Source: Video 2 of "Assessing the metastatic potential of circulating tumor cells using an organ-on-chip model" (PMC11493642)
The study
The authors grow a perfusable human microvessel network in fibrin gel in a microfluidic chip (endothelial cells, usually HUVECs, with lung fibroblasts). They add subpopulations of the A549 lung cancer line, epithelial-like holoclones or mesenchymal-like paraclones, and study their behaviour in the network.

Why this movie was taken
It is the live imaging of paraclones; a companion movie shows holoclones. Cancer cells are loaded on day 6 from a side channel, separated from the central gel chamber by micropillars. The cells are GFP-labelled, but the frames look like greyscale transmitted light with no evident GFP signal. Coloured lines appear to be tracks of manually followed cells, one colour per cell; the colours are not explained. Single panel, spinning-disk system, 13 frames, clock 00:00 to 12:00 (hh:mm), so about 1 h apart. Scale bar 100 µm. The exact endothelial cell type in this chip is not stated.

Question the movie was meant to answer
Do paraclones move within the microvessel network over 12 h, how far, and where are they relative to the vessels?

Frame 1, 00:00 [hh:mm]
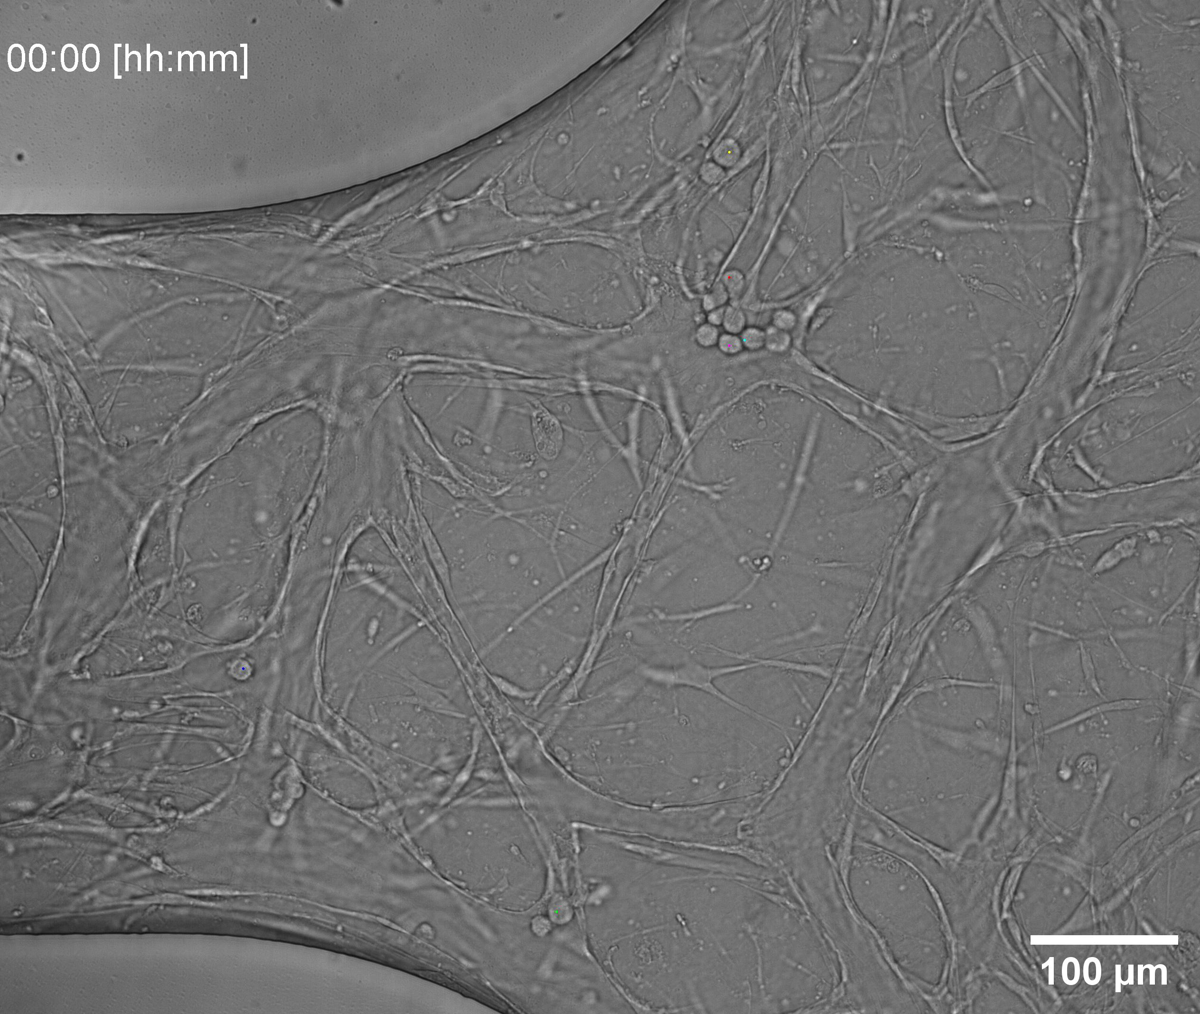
Endothelial cells have assembled into a branching network of tubes in fibrin, a self-made capillary bed. Their walls show as paired refractile borders around broad lumens, some roughly 40 µm wide, that merge at junctions and enclose islands of gel. Thin, spindly cells crossing those islands are probably the supporting lung fibroblasts, which in such co-cultures secrete growth factors and matrix that stabilise vessels. Between the two smooth micropillars, wide vessels run through the gap, the likely entry route from the side channel.

The paraclones stand in for circulating tumour cells. A mesenchymal-like cell would be expected to hold weakly to its neighbours and migrate singly, so the experiment asks whether these cells crawl along, stay lodged in or leave the vessels.

At the start they are still round, about 15–20 µm across, with no obvious protrusions, as expected of suspended cells that have not yet spread on a substrate. About ten are packed where a wide vessel meets narrower branches, and others sit singly or in pairs; small dots mark the cells to be tracked. The cluster probably collected there during loading, as flow carried cells toward tighter passages. They appear to lie within vessel outlines, but a single transmitted-light plane cannot prove they are inside the lumen.

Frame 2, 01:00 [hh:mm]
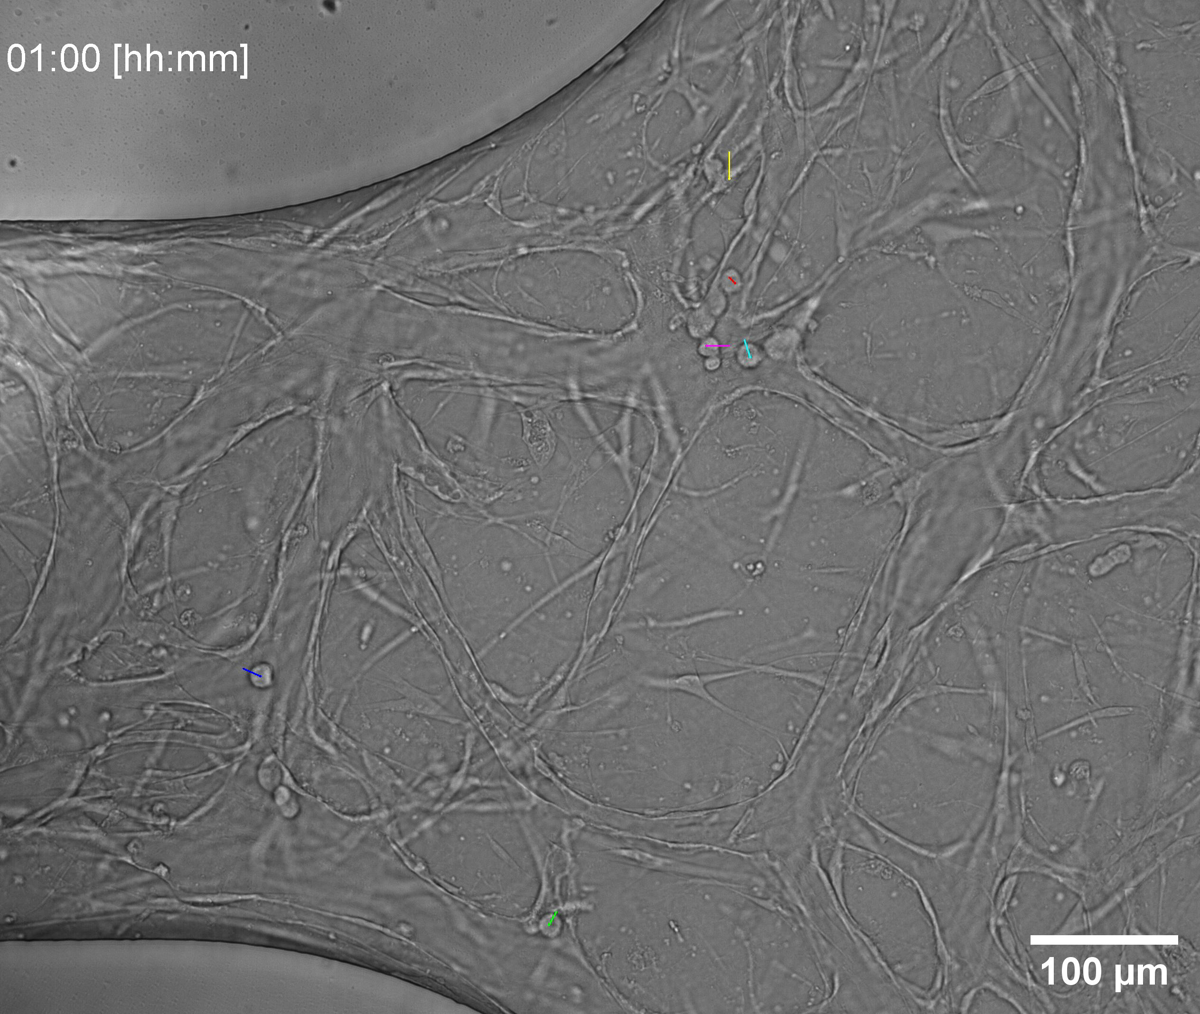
The paraclones are leaving their suspended state, attaching and starting to spread. The packed group at the junction has loosened: fewer cells remain round, and some now look irregular and flattened toward the wall beside the narrower branches. The upper tracked cell has also lost its round outline. This probably reflects integrin adhesion to the endothelium or exposed matrix, with actin-driven protrusion and weak cell–cell adhesion letting neighbours separate.

Most tracks span only about 10–20 µm, roughly one cell diameter. The whole field drifted by about 6 µm in this hour, so relative to the gel the cells moved about 6–17 µm, and the shortest steps, one in the junction group and one at the lowest cell, are close to the error. The others point in different directions, which argues against a common current carrying the cells and favours local crawling or jostling as the cluster rearranges. The lone cell near the entry shifted about 13 µm while staying nearly round, so passive displacement remains possible there.

The vessels keep their layout, though some walls have bent slightly, probably from endothelial remodelling. No cell has clearly left a vessel.

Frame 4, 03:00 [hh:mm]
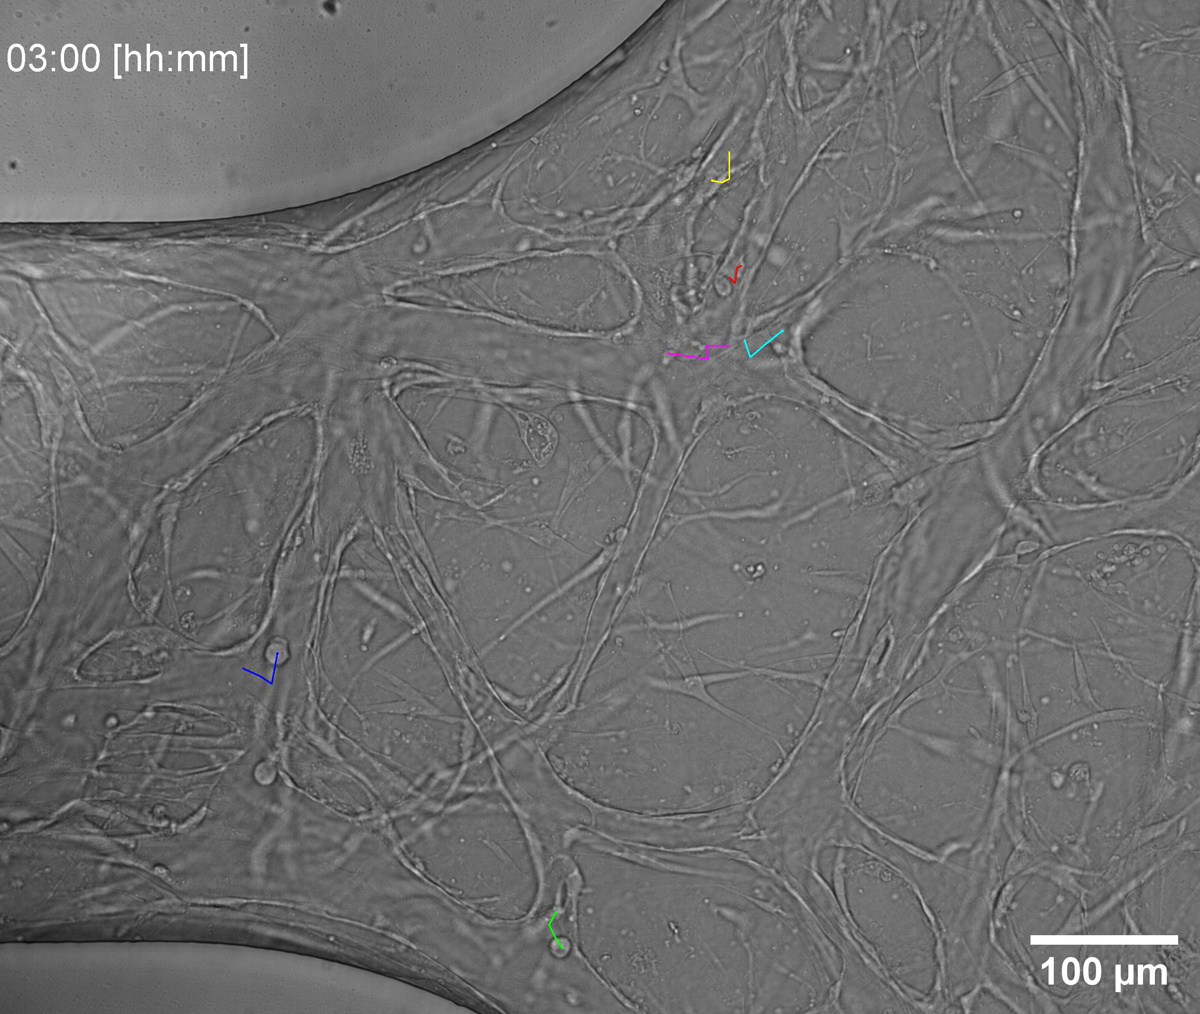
The paraclone cluster at the junction is dispersing, with neighbours migrating apart through the network. One tracked cell first paused, then advanced about 28 µm in the last hour along the wide vessel, back toward the entry side. Another turned around and moved about 30 µm over two hours to the mouth of the opposite branch. Their separation grew from about 30 to 80 µm, which fits independent crawling with weak cell–cell adhesion better than transport by flow.

Almost no round cells remain at the junction, so most have probably spread thinly on the endothelium, though leaving the focal plane could also hide them. A granular patch newly visible in a wide vessel may be such a flattened cell.

The lone cell near the entry stays round but reverses by about 20 µm along its vessel, so it is not firmly anchored: it may crawl in an amoeboid way or be nudged passively. Other tracked cells made only short steps. Some gel islands have smoother, sharper borders, suggesting endothelial remodelling or refocusing. Extravasation cannot be established.

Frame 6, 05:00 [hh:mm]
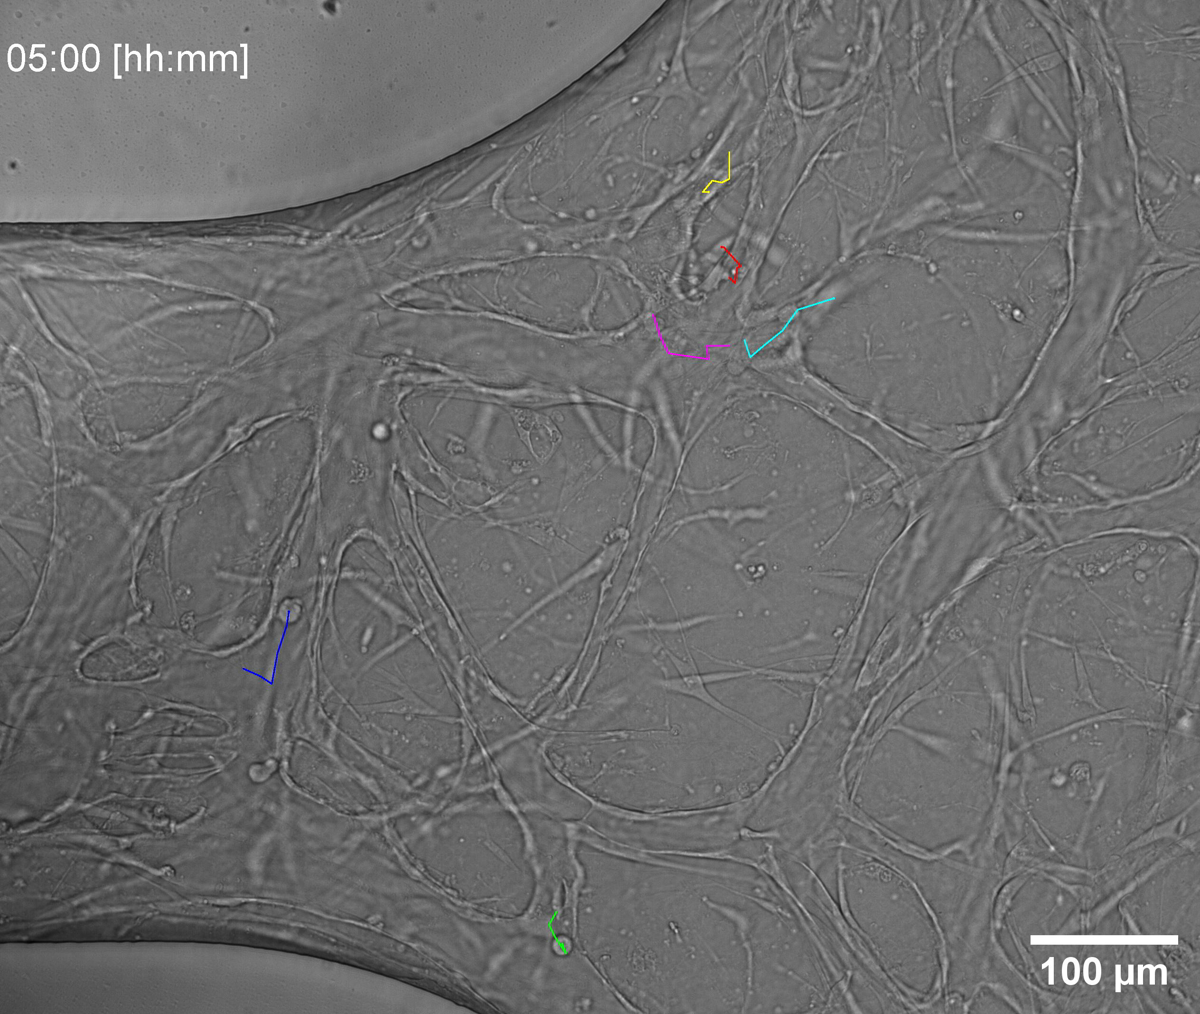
The paraclones now differ clearly in behaviour: some migrate persistently while others stall. The two that left the junction keep diverging. One advances about 40 µm along the narrow branch, faster in the second hour, and the other curves about 27 µm toward the opposite wall. Their separation rises from about 80 to 120 µm. The two tracked cells above them take a short step and then nearly stop, as expected when protrusion and adhesion vary from cell to cell.

Near the entry, the roundish cell travels another 30 µm the same way while an untracked round neighbour stays put. That favours amoeboid-like crawling over bulk flow, though the neighbour may simply be better anchored. The lowest tracked cell remains round and lodged.

The granular patch rounds up, then flattens again, which fits a weakly attached cell. The bright sphere now beside it could be a new arrival or a rounded cell.

Several pointed gel-island corners have become blunt arches, probably as endothelial tension or lumen widening reshapes the junctions. Extravasation is still not demonstrable.

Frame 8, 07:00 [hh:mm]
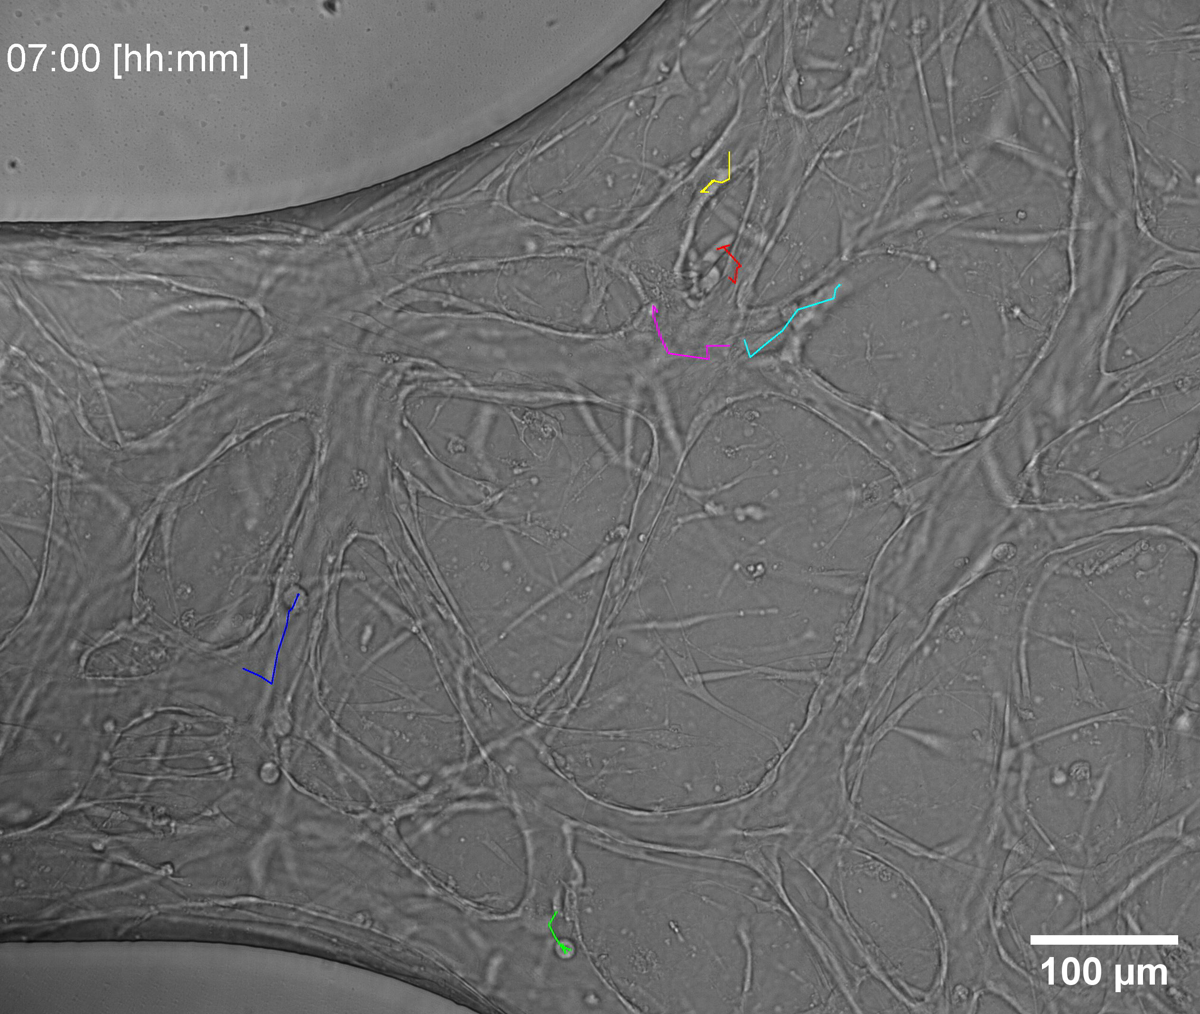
The paraclones' migration has nearly stalled. The cell in the narrow branch adds only about 10 µm in two hours after its earlier 40 µm, and its former neighbour steps about 6 µm and partly back at the opposite wall, leaving them roughly 125 µm apart. The entry cell also slows to about 13 µm but keeps its direction; the other tracked cells barely move. These cells migrate in bursts, perhaps because firmer adhesion or confinement limits protrusion and rear release. The branch cell is not the only cell there: other bodies now show in the same branch behind it, possibly further paraclones following the same route.

The bright sphere beside the granular patch shifts about 15 µm toward the wall in the first hour, then vanishes, while the patch stays put. A loose cell may have detached, flattened or left focus. In the wide far-side vessel, an oval, granular cell about 16 µm long appears by the wall; it cannot be linked to the sphere, and whether it is a paraclone or an endothelial cell is unknown.

Near the entry, the endothelium keeps reshaping: a slender gel island shortens from about 90 to 83 µm and its pointed end becomes blunt, as it would if the lumens beside it were widening. No extravasation is demonstrable.

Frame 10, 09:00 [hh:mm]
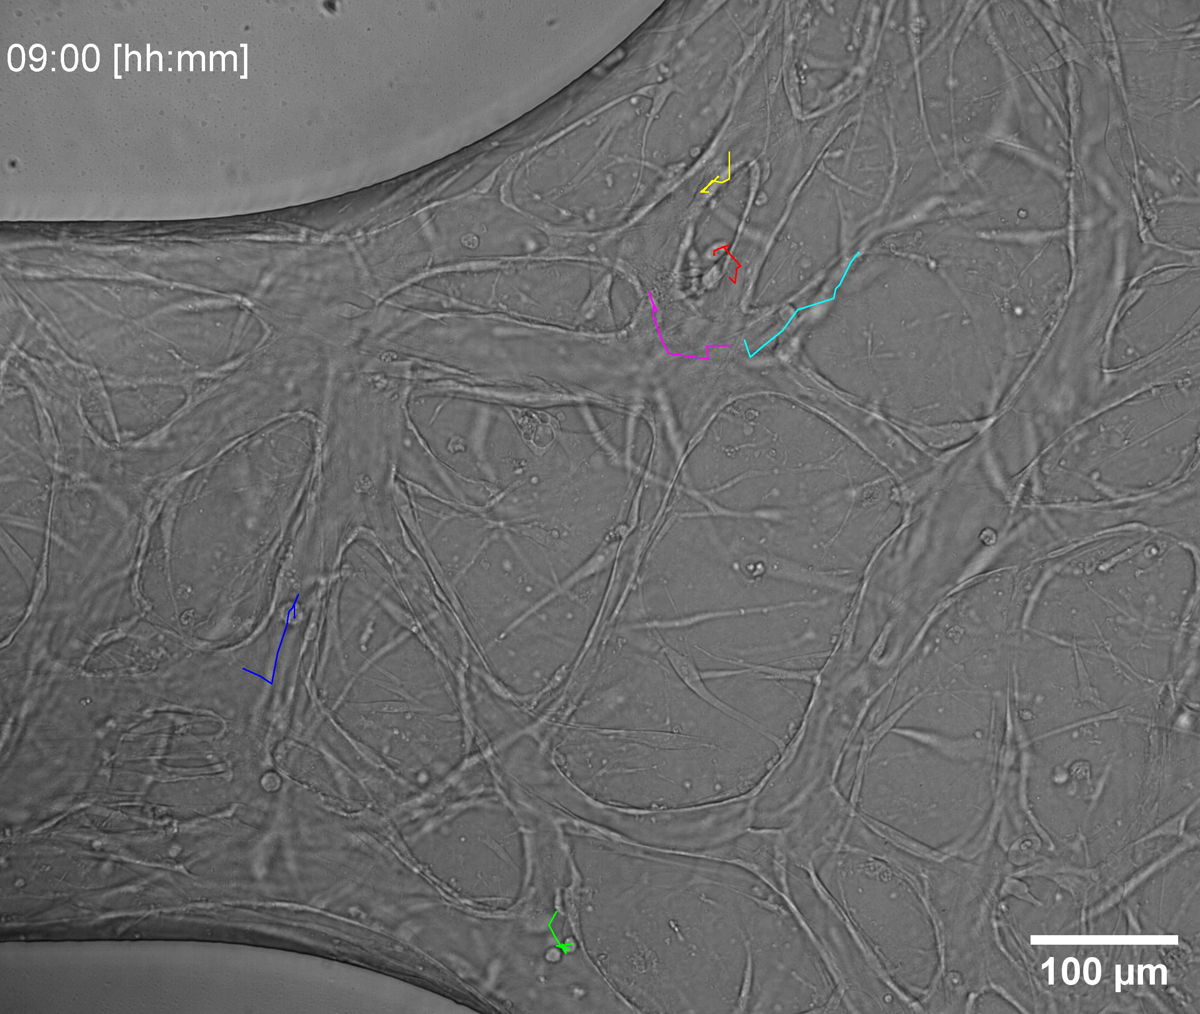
The lowest lodged paraclone has probably divided. At 08:00 it is a single round cell, unchanged in size since 03:00; at 09:00 two touching round cells lie there, each about 12 µm across against 15 µm before. Two such spheres together hold about the volume of the single one, which fits division better than a neighbour arriving, since the original body shrank as the second appeared.

The other tracked cells move in bursts, mostly as short back-and-forth steps. The branch cell restarts, adding about 26 µm in two hours, most of it in the first, with other cells trailing in the same branch. Its former neighbour advances about 14 µm along the opposite wall. The entry cell pauses, then backs up by roughly 15 µm; the uppermost tracked cell also retraces a short step. Such reversals fit weakly polarised protrusion and changing adhesion.

A round, granular cell that lay near the wall by the upper micropillar is now moving, about 15 µm and then 30 µm per hour away from the entry, if it is the same cell each time. In the wide vessel beside it, a thin cell with tapered ends comes into view, resembling a crawling, spread cell, though its identity is unknown. The oval cell in the far-side vessel has rounded up.

Near the entry, a rounded gel-island end becomes more pointed, showing that blunting is not one-way. Tracked paths mostly follow vessel outlines, without demonstrable extravasation.

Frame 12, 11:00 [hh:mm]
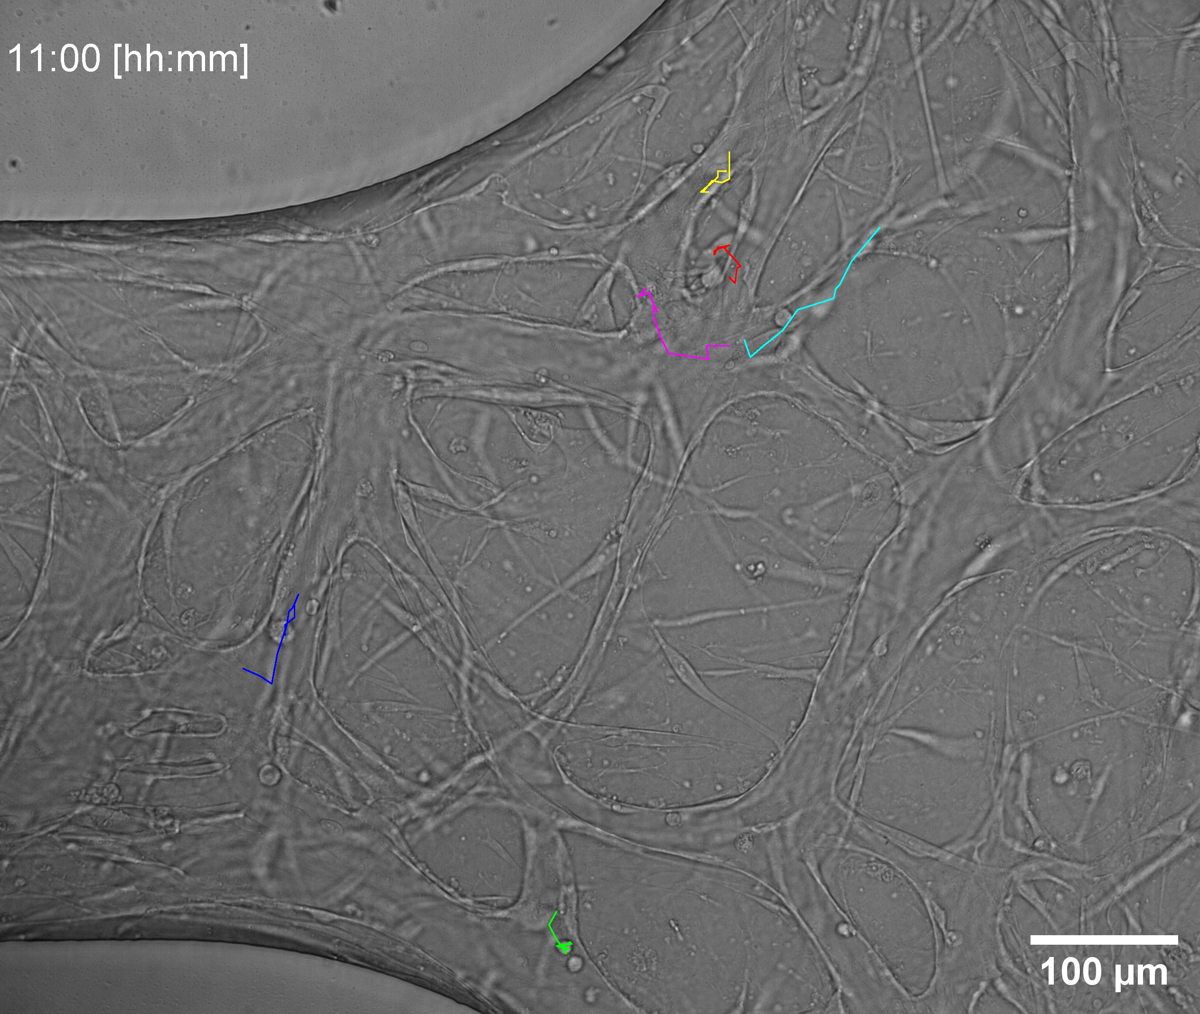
The tracked paraclones continue to move in bursts, while some untracked cells travel faster or die. The branch cell covers about 22 µm along the vessel in the first hour, then stops. Its former neighbour keeps taking steps of about 8 µm but partly retraces them, so it gains little; the two are now roughly 165–170 µm apart. The entry cell drifts back about 10 µm, the uppermost cell takes another short step, and the cell below it stays put. Probably adhesion and contractility limit each advance. The leading branch cell is well ahead of several cells trailing behind it, one of which has rounded up near the branch mouth.

The cell in the wide far-side vessel is probably dying. At 10:00 it swells a large, clear blister from a granular remnant, and at 11:00 only a compact cluster of small beads remains, as in blebbing and fragmentation rather than spreading. Whether it is a paraclone or an endothelial cell is unknown.

The two probable daughters of the lowest lodged cell stay together, but one shifts around the other by about 15 µm, so they are loosely held. The round, granular cell near the upper micropillar turns back and moves toward the entry, about 45 µm and then 25 µm, if it is the same cell; its unspread shape fits amoeboid crawling or passive rolling.

Small gel islands near the entry continue to narrow and shorten while their borders stay crisp, which favours endothelial remodelling. Extravasation is still not demonstrable.

